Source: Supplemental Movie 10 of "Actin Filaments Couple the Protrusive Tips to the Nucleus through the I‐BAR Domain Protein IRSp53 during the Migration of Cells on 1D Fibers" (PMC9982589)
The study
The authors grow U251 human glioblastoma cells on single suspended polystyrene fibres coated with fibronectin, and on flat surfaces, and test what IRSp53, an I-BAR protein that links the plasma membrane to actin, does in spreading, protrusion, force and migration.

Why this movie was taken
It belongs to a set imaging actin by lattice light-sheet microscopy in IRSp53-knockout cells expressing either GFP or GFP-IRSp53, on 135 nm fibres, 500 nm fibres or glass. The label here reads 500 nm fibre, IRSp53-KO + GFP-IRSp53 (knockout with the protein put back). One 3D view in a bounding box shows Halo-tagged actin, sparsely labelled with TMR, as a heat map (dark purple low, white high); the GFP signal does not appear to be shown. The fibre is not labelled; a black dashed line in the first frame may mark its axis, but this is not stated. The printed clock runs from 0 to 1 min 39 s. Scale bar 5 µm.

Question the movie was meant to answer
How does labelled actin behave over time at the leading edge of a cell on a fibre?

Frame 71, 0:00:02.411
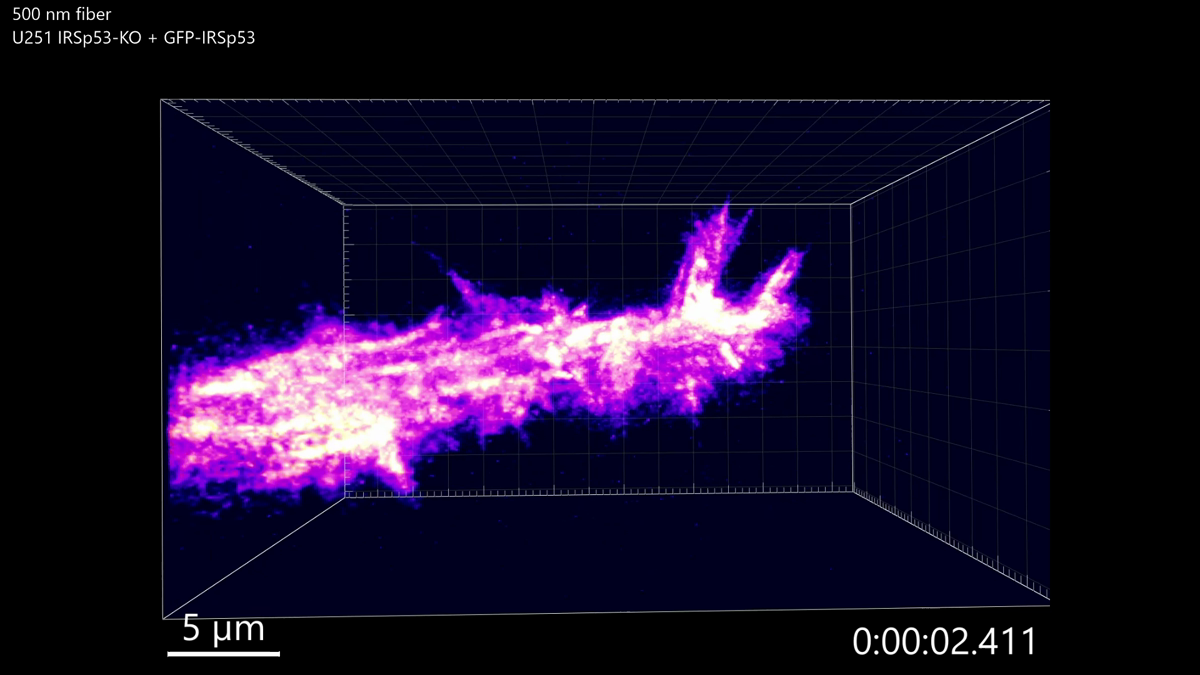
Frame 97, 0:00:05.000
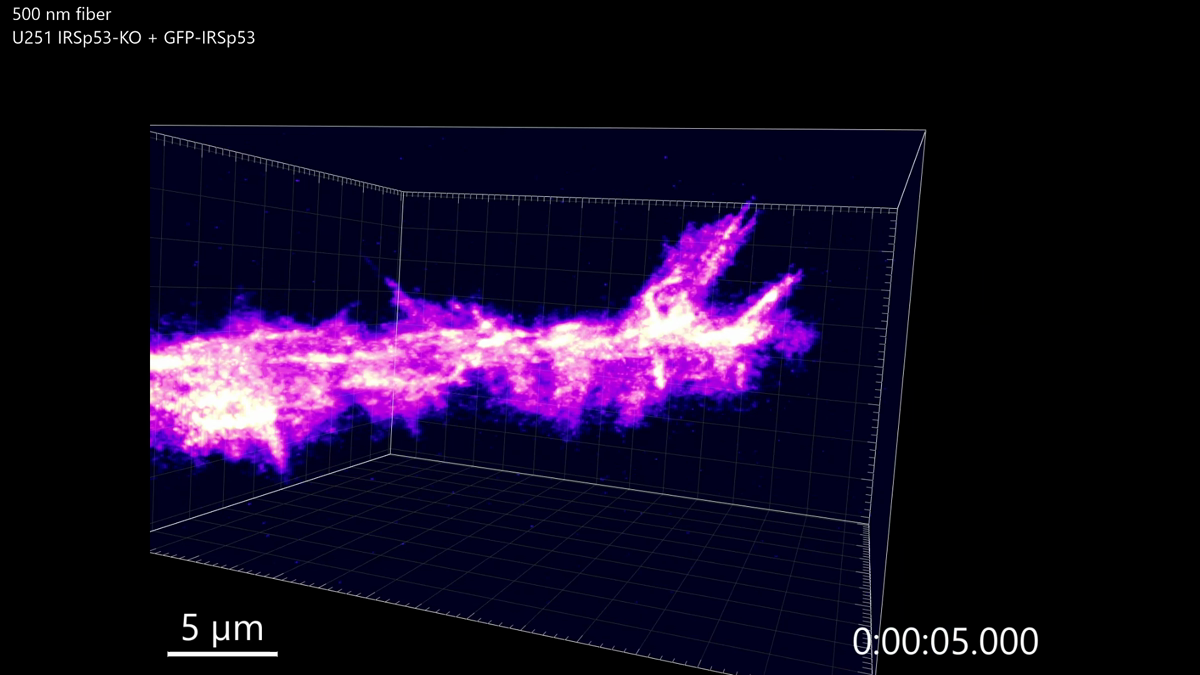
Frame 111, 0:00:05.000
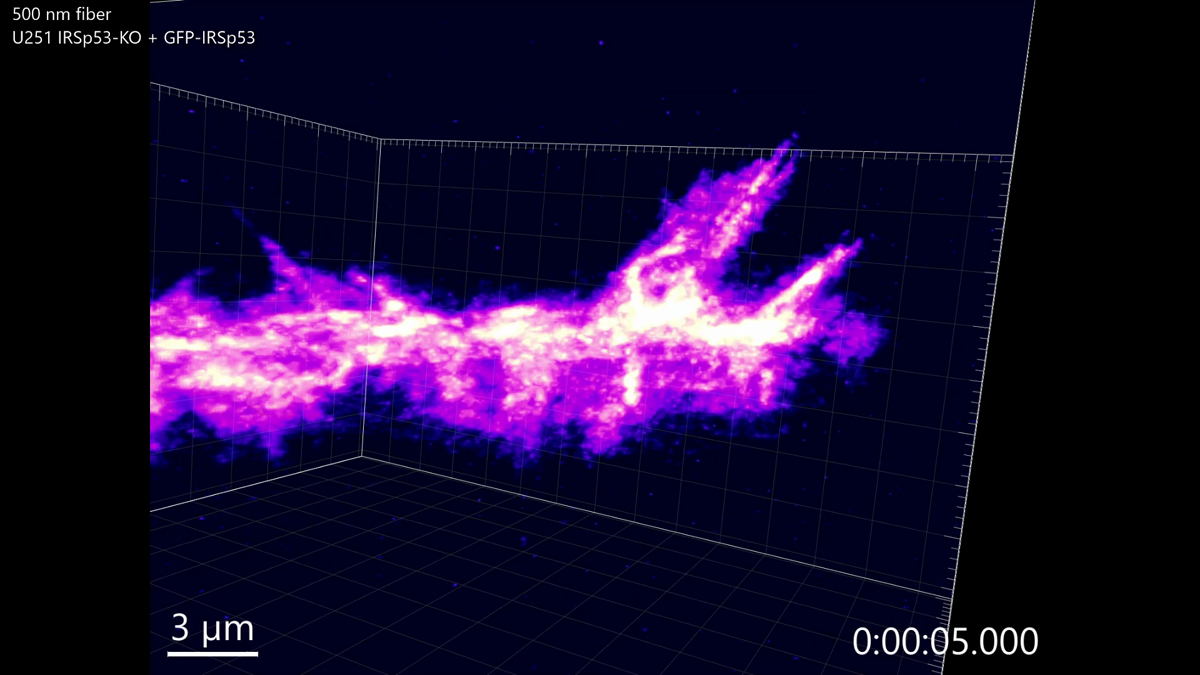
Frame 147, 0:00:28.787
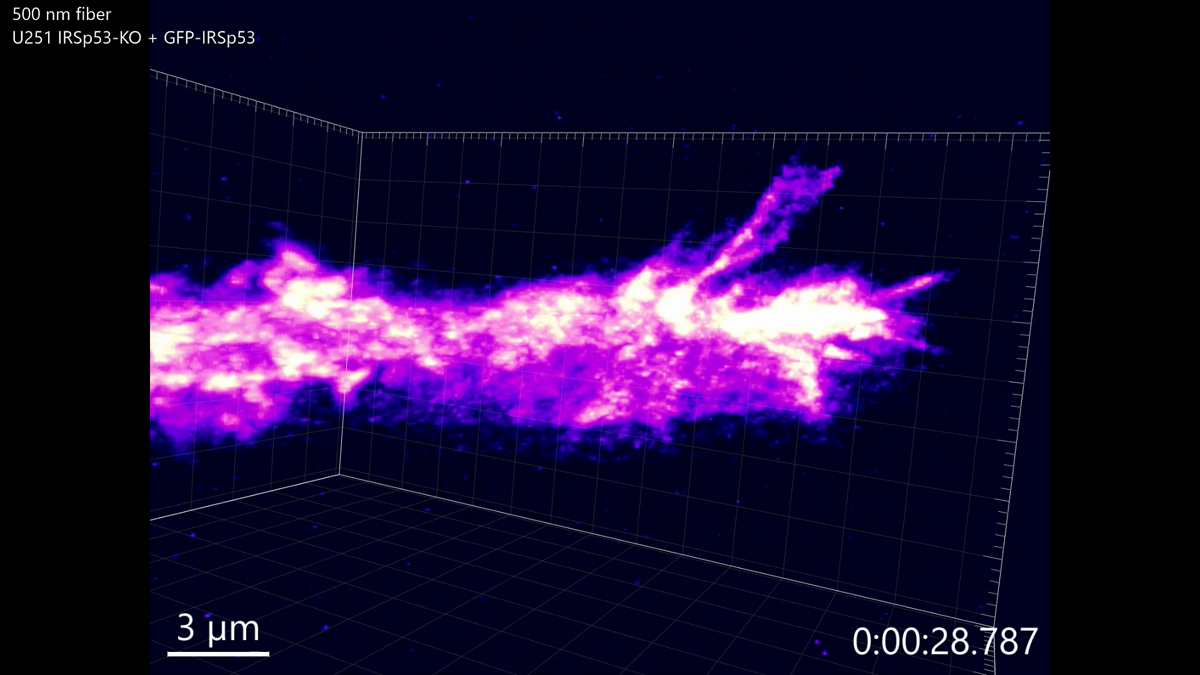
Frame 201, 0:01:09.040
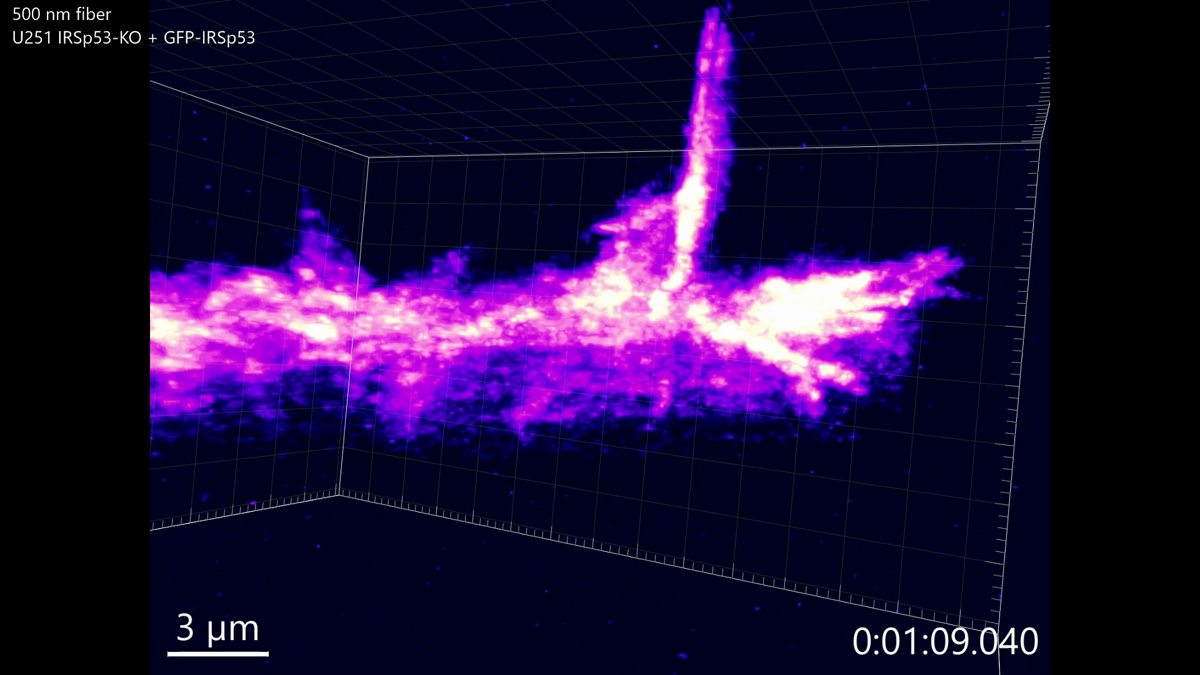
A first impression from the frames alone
A ribbed sheet becomes a dense rod, through alternating narrow and wide states. Seen: a ribbed web at 8-15 s becomes a strand or two strands at 17-25 s, one strand near 30-32 s, a frayed stalk about 2 µm wide at 40 s, a stalk with a bright core at 48 s, and a compact rod by 55-63 s. Known: ruffles on fibre-borne cells can give rise to twines (PMC7374753). Inferred: zippering of ribs, folding of the sheet, or twisting of a flat ribbon. The alternation favours some twisting, while the bright core appearing at nearly unchanged width at 48 s favours real gathering of actin.

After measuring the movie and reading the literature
Side sheet shrinks, then a swinging bar grows
In one protrusion on one glioma cell gripping a thin fibre, an actin-rich side sheet shrinks to one or two faint strands and about ten seconds later the same site carries a brighter, longer, swinging bar; the rendered images fit shrinkage and regrowth better than one sheet being squeezed steadily into a rod, but cannot prove it.

The decisive tests, total actin signal and true cross-sections in 3D, cannot be run on this rendered movie, and there is 1 protrusion in 1 cell. Within those limits the first reader's shapes are real, but steady compaction from sheet to rod is not supported.

A glioma cell with IRSp53 restored sends a side protrusion off its fibre. The movie replays the same 99 s with a moving camera; a clock model matched 24 of 24 clocks checked, so views could be matched in time. A ribbed web at 7-14 s becomes one or two strands at 17-25 s, then a broadening stalk, then a long swinging bar.

The order of events is the main evidence. From 7 to 25 s rendered signal above the body falls from 5.3 to 1.5 units. The strand at 21-25 s is 0.68 µm wide and dim, and at 23-27 s it is dim in 4 of 4 views. Squeezing a sheet together should not dim it. Brightening comes later, with widening to 1.44 µm at 47 s. The supposed compact rod at 58-62 s is 1.4-1.6 µm wide and two-pronged. These measurements are seen; recession followed by regrowth is inferred.

Several results cut the other way. A bright streak at 14-18 s could be brief gathering. From 47 to 54 s width falls to 0.95 µm with a saturated core. A maximum-type rendering loses summed signal when a sheet folds. The neighbouring tip zone also brightened, 0.59 to 0.78. Projected length rises unevenly, so its rough match to published twine growth is weak.

From 43 to 54 s the tip is cut flat, as if leaving the imaged volume, and the camera circles the fibre, so the upright protrusion shows mainly one width. The bright core at 48 s is thus not independent proof of gathering. At 65-67 s widths of 0.74 µm from the front and 1.19 µm from about above suggest a flattened bar, yet at 58-63 s the views agree.

None of 4 other movies opened clearly repeats the change; the 135 nm rescue cell is a weak partial match. Dependence on IRSp53 is untested. In the text, figure and supplement examined, the paper uses this imaging only for retrograde flow. Ruffle-derived, freely swinging twines on fibres are already published, as are ruffle collapse and filopodial twist. What remains is one further case of ruffle-to-twine behaviour, with a dim interval between sheet and bar; mechanism untested.

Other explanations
1. The sheet is zippered or folded into the rod, about 15%. For: published ruffles stratify into denser twines; bright streak at 14-18 s; narrowing at 47-54 s with a saturated core. Against: the strand then dims, and the bar at 58-62 s is wider than it.

2. A flat ribbon only turns or twists at constant actin, about 10% as a full account; turning as a contributor to the width changes is about 50% and not exclusive. For: non-monotonic width; 0.74 µm (front, 65.4 s) against 1.19 µm (about from above, 66.7 s), fixed threshold. Against: front and other views agree at 58-63 s (1.5-1.7 against 1.6 µm); area and signal rise several-fold from 25 to 58 s, though that region includes other ruffles.

3. Viewing or display artefact as the main cause, about 15%. Foreshortening, perspective, clipping and saturation certainly distort 40-56 s. Fitted elevations are about 2°, 60° and 93-100° (frames 173, 318, 398): the camera orbits roughly about the fibre while the protrusion stands upright, so those views repeat nearly the same width rather than giving independent cross-sections. The bright core at 48 s is therefore not proof of gathering. Against: the dim state is seen in 4 views, and the long bar in several views at 58-70 s.

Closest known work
Nearest: PMC7374753 (passages opened). On suspended fibres ruffles extend, stratify into denser twines 'presumably due to folding-over and buckling', grow at about 0.1 µm/s and swing freely in 3D. Same: ruffle, then swinging lateral protrusion on a fibre. Left as new here, from 1 protrusion: a dim, narrow interval between sheet and bar, and a broad, two-pronged bar, in a glioma cell.

PMC8042924 (passages opened): lattice light-sheet imaging of optogenetic Rac1 ruffles that collapse into very bright compact structures and unfurl with rotation. Same: compact and wide states. Differs: its collapsed state is bright, here the narrow state at 21-27 s is dim.

PMC8960877 (passages opened): filopodia sweep and rotate through twist of the actin shaft, mean tip rotation 0.4 deg/s. Same: swinging. Differs: thin filopodia; shaft twist is not shown here.

PMC8355319 and PMC7296148 were search hits only, not opened.

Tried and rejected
Fixed-threshold widths are confounded by brightness, so FWHM on decoded colours was also used; saturation still inflates FWHM at 43-65 s. The first box-pose fit gave no output; the rerun fitted frame 173 within about 2 px, frame 318 within 4-7 px and frame 398 only within 12-17 px at the plausible focal settings. Matched views were meant as independent cross-sections at 40-55 s but are not, because of the orbit. Frame 398's thin spike was considered as the ribbon edge-on; a separate filopodium could not be excluded. Four view requests failed because the movies had not been opened. The tip-edge test returned 47 px at 39.8 s, so clipping is claimed only from 43 s. Total 3D signal cannot be recovered from the rendering.

